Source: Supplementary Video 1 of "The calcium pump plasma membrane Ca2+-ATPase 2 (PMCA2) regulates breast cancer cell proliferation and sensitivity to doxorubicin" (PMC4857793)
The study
The authors examine the plasma membrane calcium pump PMCA2 in human breast tissue and tumours. They also use siRNA to silence it in MDA-MB-231 cells, a human basal-like breast cancer line, with or without a low-dose pulse of doxorubicin (20 nM, 24 h), and follow the cells over time.

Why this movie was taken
It is one of two movies accompanying the siRNA experiments, used to look at cell morphology over time. The caption gives only the video number, so it is unsure whether these cells received non-targeting or PMCA2 siRNA, and whether doxorubicin was given. It is a single greyscale field without fluorescent markers, apparently phase contrast, probably from the IncuCyte ZOOM used in the study. The printed clock runs from day 0, 0:00 to day 4, 2:45 in 130 frames, about 46 min apart on average; what time zero corresponds to is not stated. Scale bar 300 µm.

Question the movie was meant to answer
How do the number, shape and condition of the cells develop over these days in culture?

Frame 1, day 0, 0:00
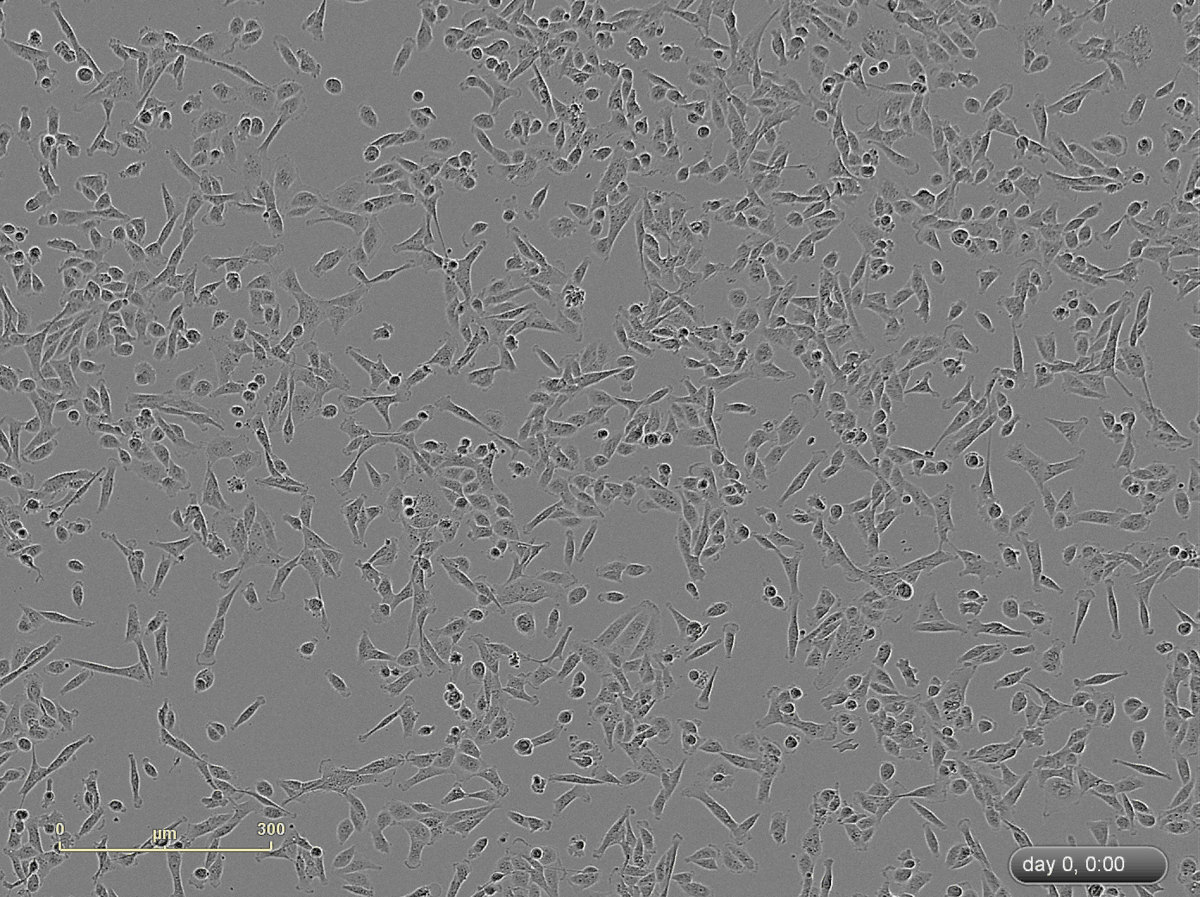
These are MDA-MB-231 cells, a basal-like breast cancer line that behaves more like mesenchyme than epithelium. In other work they make little E-cadherin, so they crawl largely as individuals, using actin-driven protrusions and contractile tails, and in healthy culture they divide roughly every one to one and a half days. PMCA2 sits in the plasma membrane and spends ATP to export calcium, helping keep cytosolic calcium low; calcium in turn influences migration, cell-cycle progression and death. The experiment asks whether losing this pump, with or without low-dose doxorubicin, which poisons topoisomerase II and damages DNA, changes growth, shape or survival. Which treatment these cells received is unknown.

At the start the population is already attached and subconfluent, with ample bare substrate for spreading and division. Many cells are polarised spindles with long tails, others are polygonal or carry broad, fan-like lamellipodia, so adhesion and the cytoskeleton are working. They touch and overlap without sealing into a sheet. Scattered rounded, refractile cells may be in mitosis or weakly attached, and a few knobbly, fragmented-looking ones are probably dying. A few large, flat cells stand out. One frame cannot settle these fates, nor establish any treatment effect.

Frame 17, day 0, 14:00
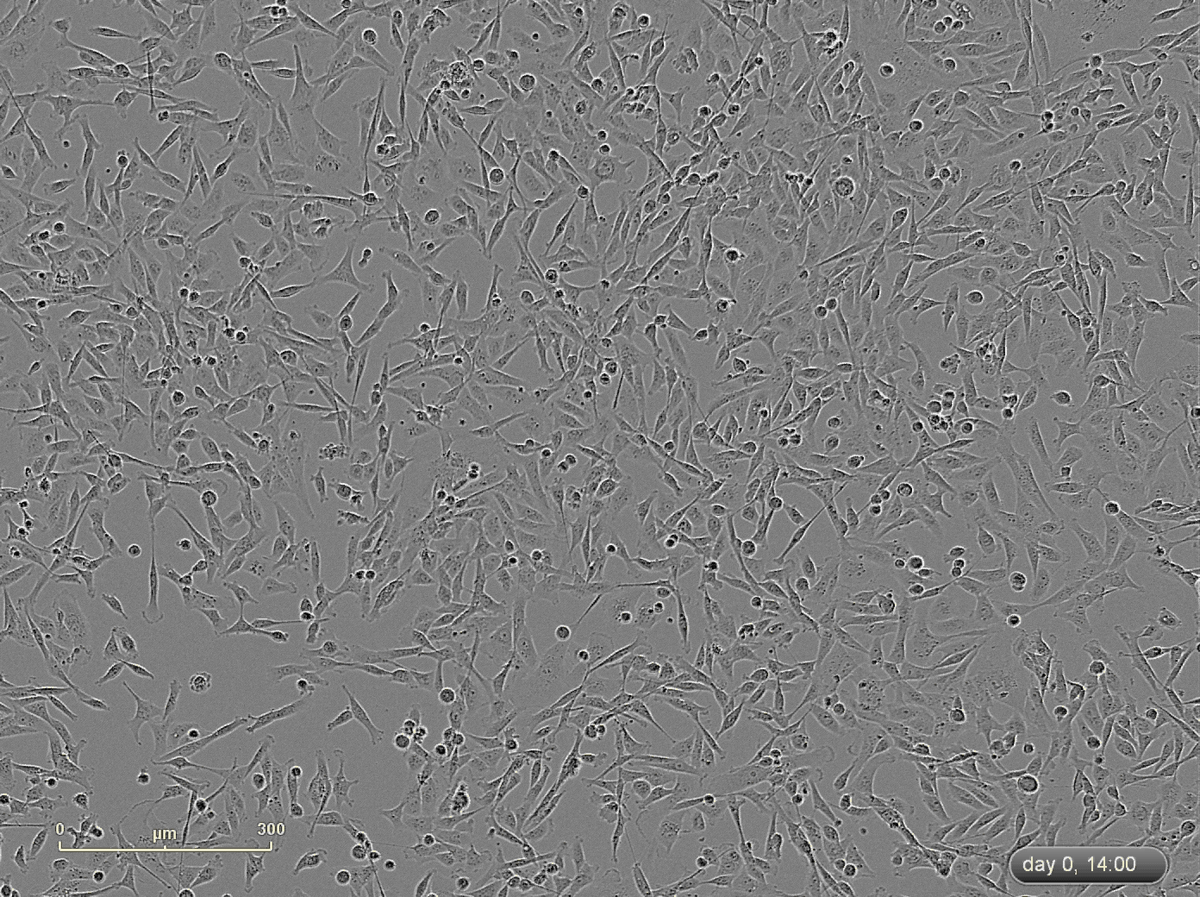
The cells are growing and moving as an active population, and over these 14 hours they fill much of the bare substrate. Their shape changes first: many compact, oval cells have become slender spindles with long processes by about 3 hours. That is too fast to need division, so it probably reflects renewed actin protrusion and adhesion, perhaps as cells recover from handling or a medium change. Crowding then builds more gradually, through migration and probably division. Neighbours rearrange from frame to frame, and short-lived rounded cells and round pairs keep appearing, as expected when cells round up for mitosis and split. Some rounded cells could instead be detaching.

Clusters of knobbly, blebbed cells and fragments persist, so some death probably continues, but losses do not outpace the filling of the field. Cells still overlap without forming a sheet, and a sparse area remains at lower left. Nothing yet indicates growth arrest or widespread toxicity, although a delayed treatment effect remains possible.

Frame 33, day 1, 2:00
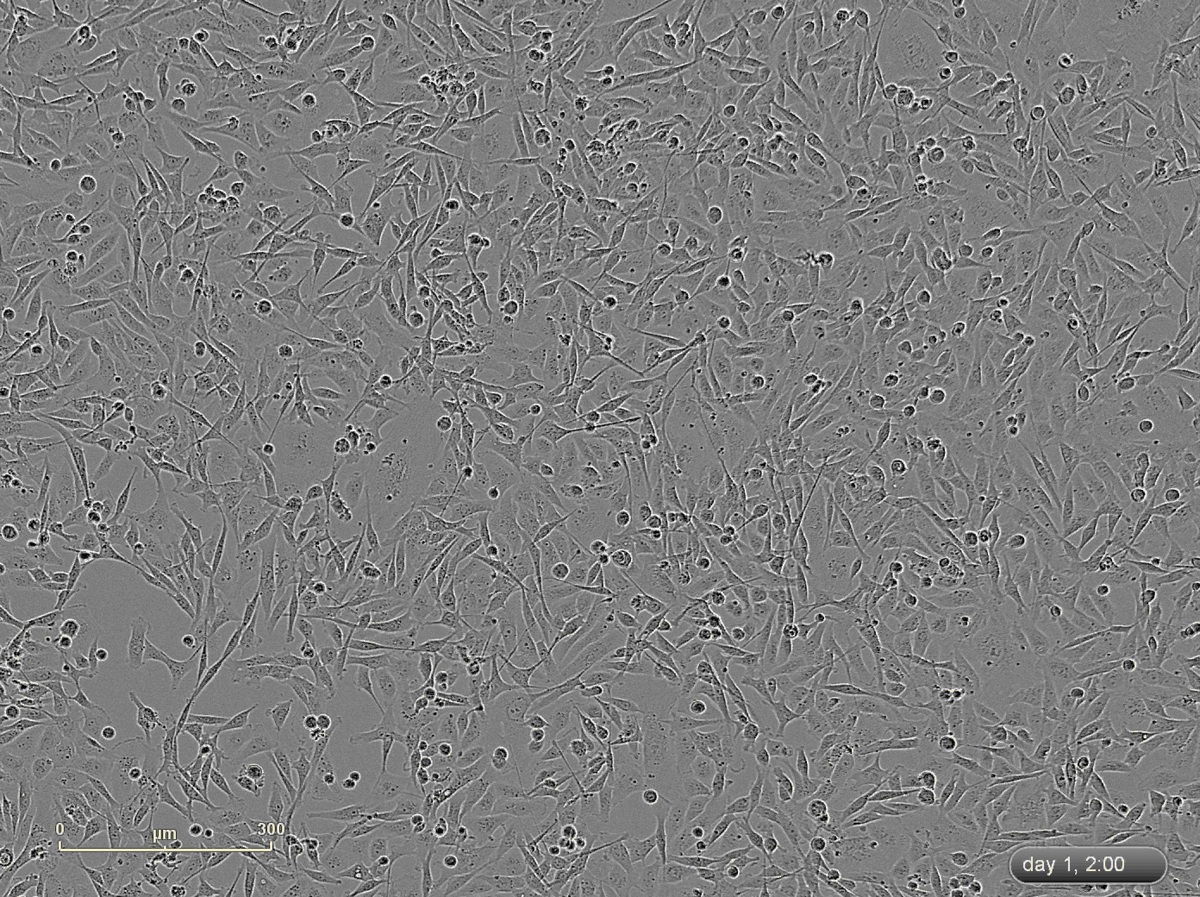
The population keeps growing and is now near confluence, without settling into a quiet sheet. Over these 12 hours spindle and polygonal cells steadily pack into the remaining bare ground, and the once-sparse area shrinks to a few gaps crossed by cells with long processes. Neighbours still change between frames, so crowding has not stopped migration. Rounded cells and close pairs keep appearing in new places throughout the interval, so division probably continues; 12 hours is about a third to half of a typical cycle for this line.

Blebbed clusters and fragments also persist, so some death probably runs alongside proliferation without outweighing it. Several very large, thin cells with granular centres lie among the spindles. They could be polyploid or senescent-like, which DNA damage can produce, but untreated MDA-MB-231 cultures contain such cells too, so they do not reveal the treatment.

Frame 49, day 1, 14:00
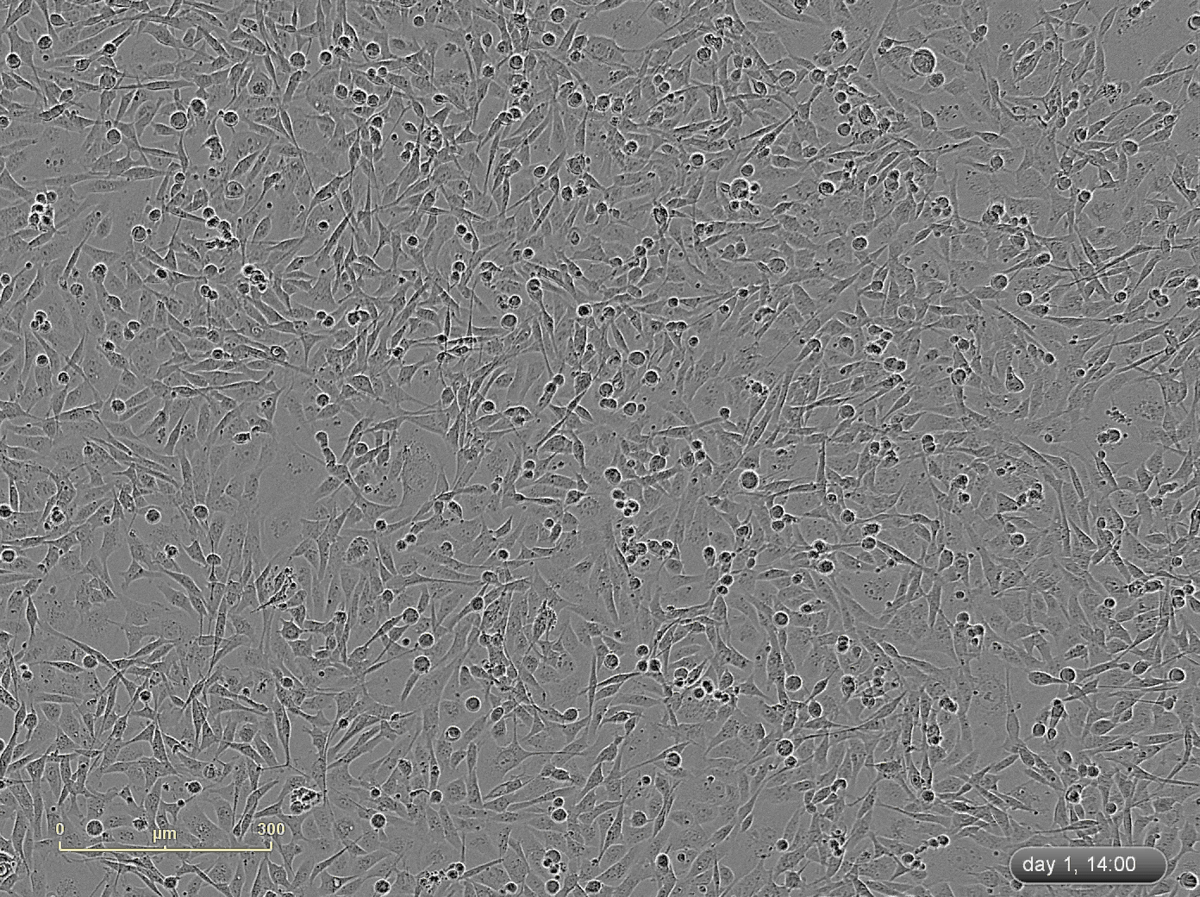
The population has closed almost all of its remaining gaps and keeps accumulating cells at confluence, as expected of a transformed line with weak contact inhibition. The open patch at lower left narrows gradually and is now crossed by spindles and thin, spread cells. Neighbours still exchange places between frames, and in places spindles lie parallel in short streams, probably because elongated cells align when they crowd.

Rounded cells become somewhat more numerous, with singles and pairs changing position throughout, so mitosis probably continues. Some now sit in bunches that last for hours, longer than the roughly one hour a normal mitosis takes. These may be cells with little room to respread, loosely attached cells on top of the layer, mitotically delayed cells or dying ones; individual fates cannot be followed at this spacing. Knobbly clusters persist without opening holes, so death still does not outweigh growth. Near the top, a very large, flat cell with a granular centre gives way between 12:30 and 13:15 to a smooth sphere roughly 35 to 40 µm across, so it has probably released its adhesions and contracted its cortex. A polyploid cell entering mitosis would do this, but so would one rounding before death.

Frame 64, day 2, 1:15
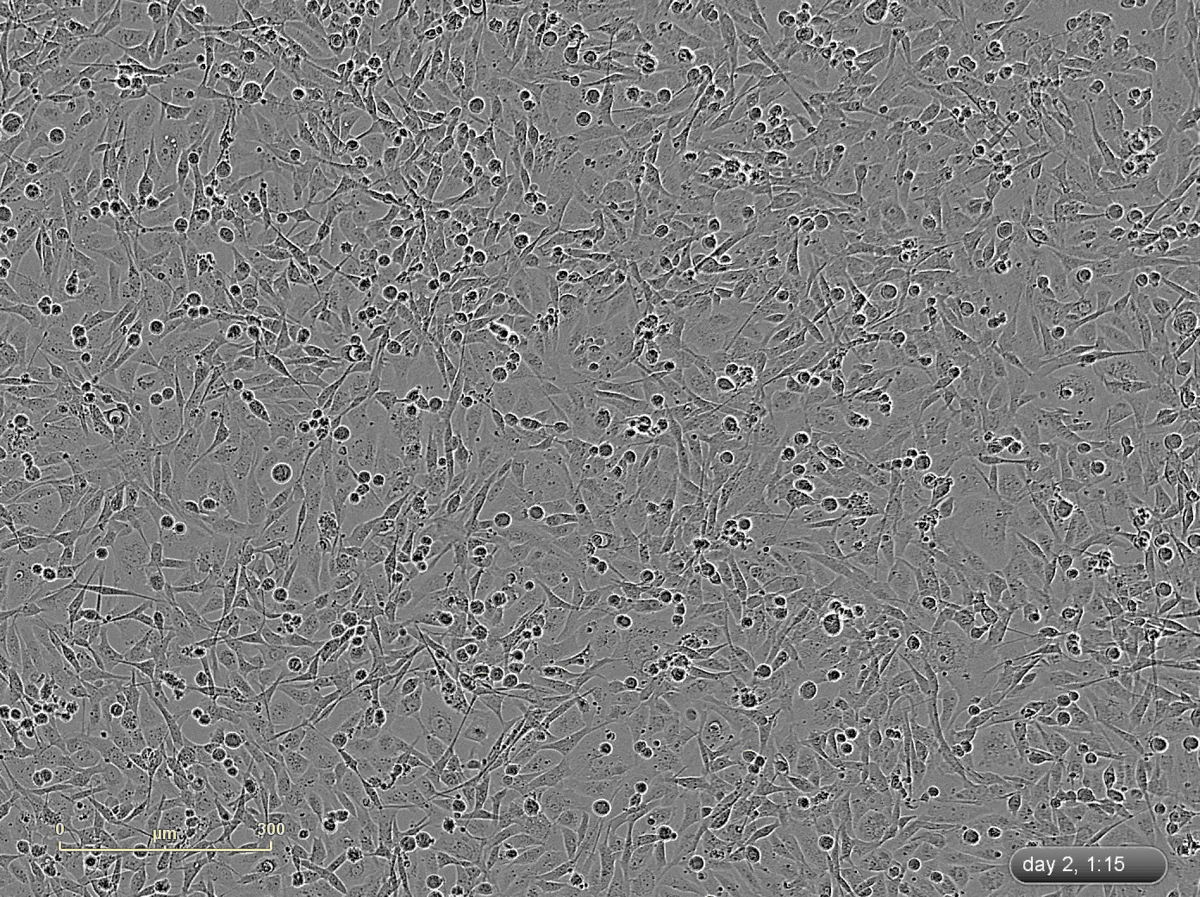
The population has reached confluence and still has not gone quiet: cells keep adding and rearranging, but a growing share are now rounded. The former sparse area at lower left is covered by spindles and thin, spread cells. Rounded singles and pairs increase gradually across the whole field, by roughly a quarter up to 0:30, and many change place between frames, so ongoing division probably accounts for part of the rise. Crowding probably adds to it, by leaving cells less substrate to respread on. The further jump in refractile cells and fine fragments at 1:15 coincides with a sharper focus and a shifted field, so it is not sudden rounding or death.

Death still seems to increase modestly before that. Knobbly, blebbed clusters become more frequent, and some stay near one spot for hours, as expected of dying cells rather than mitoses. The layer beneath stays closed, so survivors probably spread or move into vacated space. The large rounded cell near the top stays a smooth sphere until about 20:00, nearly seven hours after it rounded and too long for ordinary mitosis. It then elongates and re-rounds without visibly dividing, so it is probably still contractile; mitotic arrest or loss of adhesion is possible. Crowding, nutrient depletion or delayed treatment effects could each explain the extra death.

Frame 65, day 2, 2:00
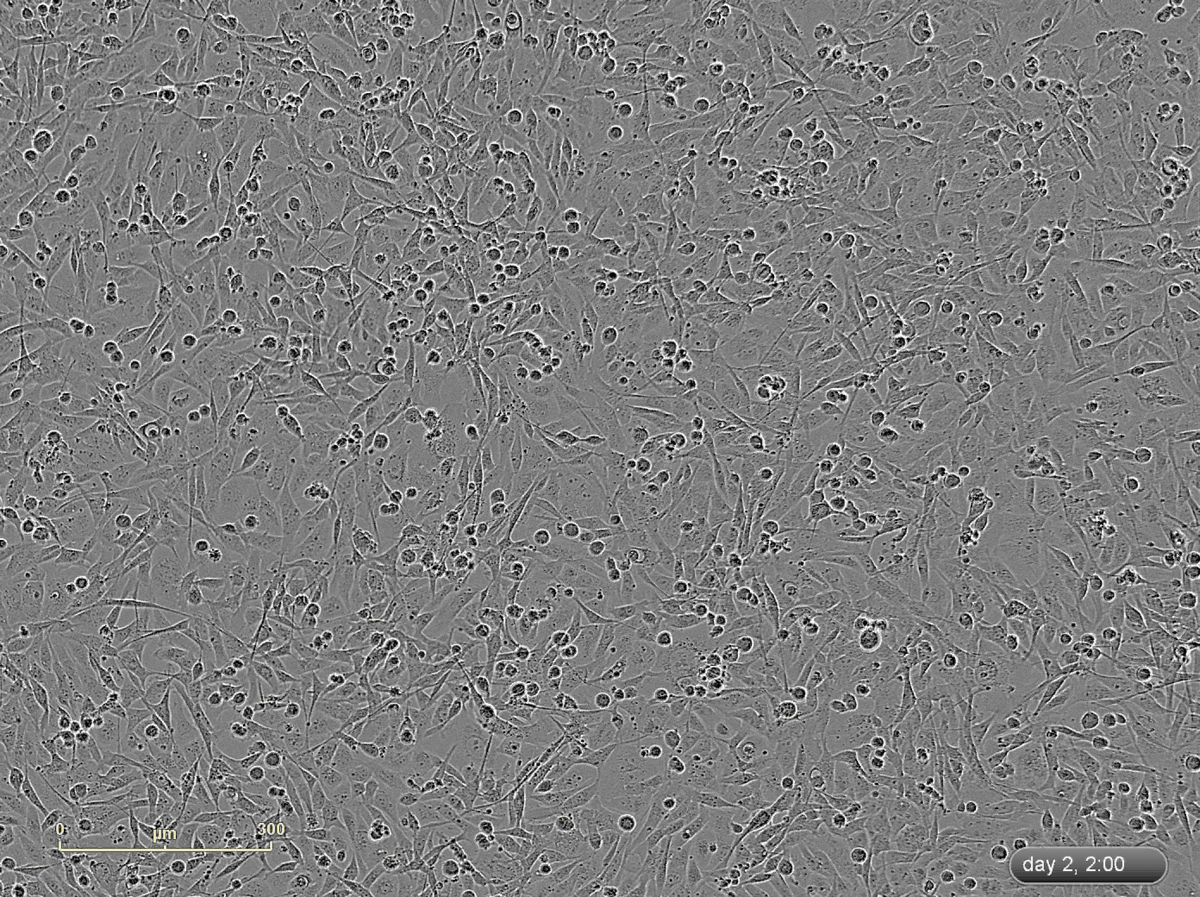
The layer stays confluent and keeps turning over, with division and death now distinguishable in individual cells. The whole field shifts between these frames, so the displacement shared by all the cells is not migration. Allowing for it, one large, smooth rounded cell in the lower right is replaced by a touching pair, which fits cytokinesis and supports the view that some rounded cells are mitotic. A little higher, another large rounded cell, already blebbed at one edge, becomes a fragmented cluster. That fast collapse suggests apoptosis, with actomyosin contraction driving the blebbing, though no death marker confirms it.

Other cells hold their state: the large rounded cell with small round companions near the pair stays intact, and many single cells remain round. In 45 minutes these could still be ordinary mitoses. Overall density and the amount of debris hardly change, so the balance between division and death has not visibly shifted.

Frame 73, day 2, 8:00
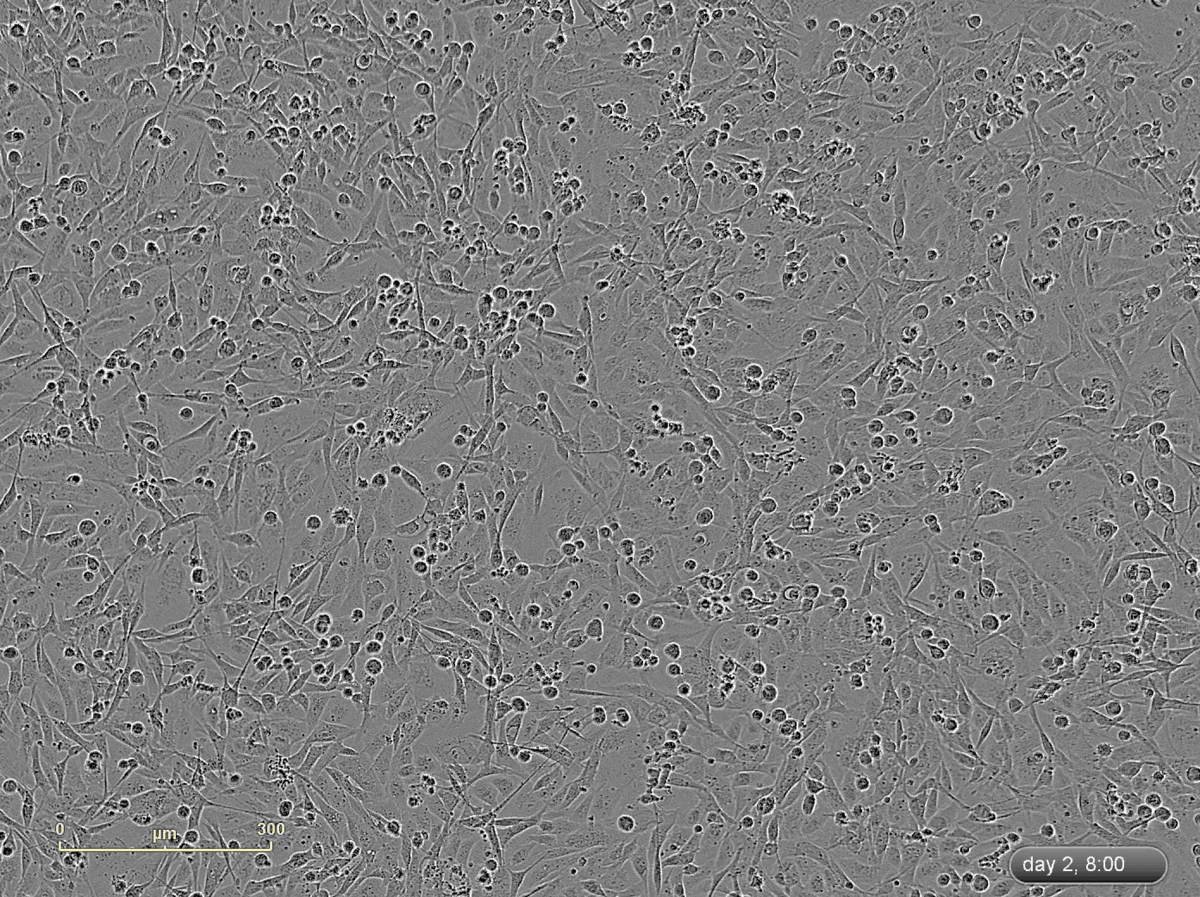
The population is still confluent and turning over, but over these six hours death leaves more lasting traces. At least two knobbly clusters in the left half persist throughout. One lies against the granular centre of what looks like a very large, flat cell, already visible at 2:00, and the smooth area beside it is probably that cell's thin sheet rather than bare ground. Dying cells in culture have no professional phagocytes to clear them, so their bodies probably break down in place, with neighbours engulfing only some of the material.

Above and to the left of that patch, a round body sits inside a clear vacuole with a crescent of host cell around it, and the pair keeps this form throughout while the host stretches into a spindle. This fits one cell engulfed by another, though one cell lying on top could mimic it. Entosis is one route; in epithelial cancers it begins with detachment and cadherin-mediated adhesion [PMC12524069].

Nearby, a smooth rounded cell becomes heavily blebbed within about an hour and stays so for over two hours. This fits apoptosis better than mitosis, although blebbing alone cannot identify the pathway. Other bunches of smooth rounded cells last several hours, supporting prolonged rounding.

Spindles elsewhere keep rearranging and rounded pairs still appear, so motility and probably division continue. The layer has not collapsed.

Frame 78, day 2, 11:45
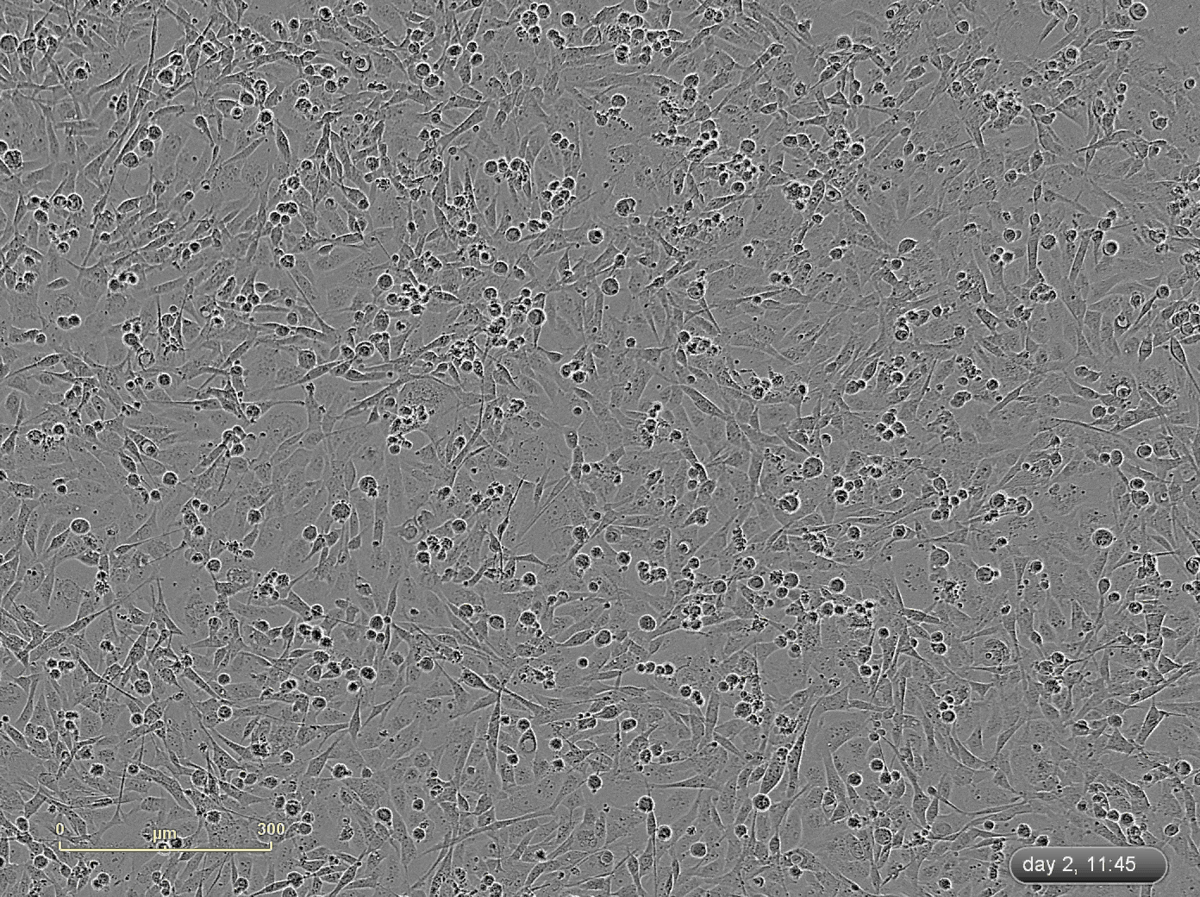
The population is still confluent and turning over, and some of its prolonged rounded cells now appear to be heading for death. In the left half, a bunch of mostly smooth rounded cells turns, within about 90 minutes, into a knobbly group of small round bodies that stays there to the end. That fits apoptotic fragmentation better than successive mitoses, though cells lying on top of one another could add to the effect.

The nearby blebbed cell has not broken up: it stays ragged until about 11:00, then looks rounder and smoother. It may be swelling in secondary necrosis, but blebbing can also reverse, so the earlier apoptosis reading is less secure. The very large granular cell beside the persistent cluster keeps its smooth oval centre while the knobbly bodies shift along its edge, which supports an intact, spread cell with remains lying against it. Whether its granules include engulfed debris cannot be told.

Spindles keep rearranging without holes opening, so motile survivors still maintain cover.

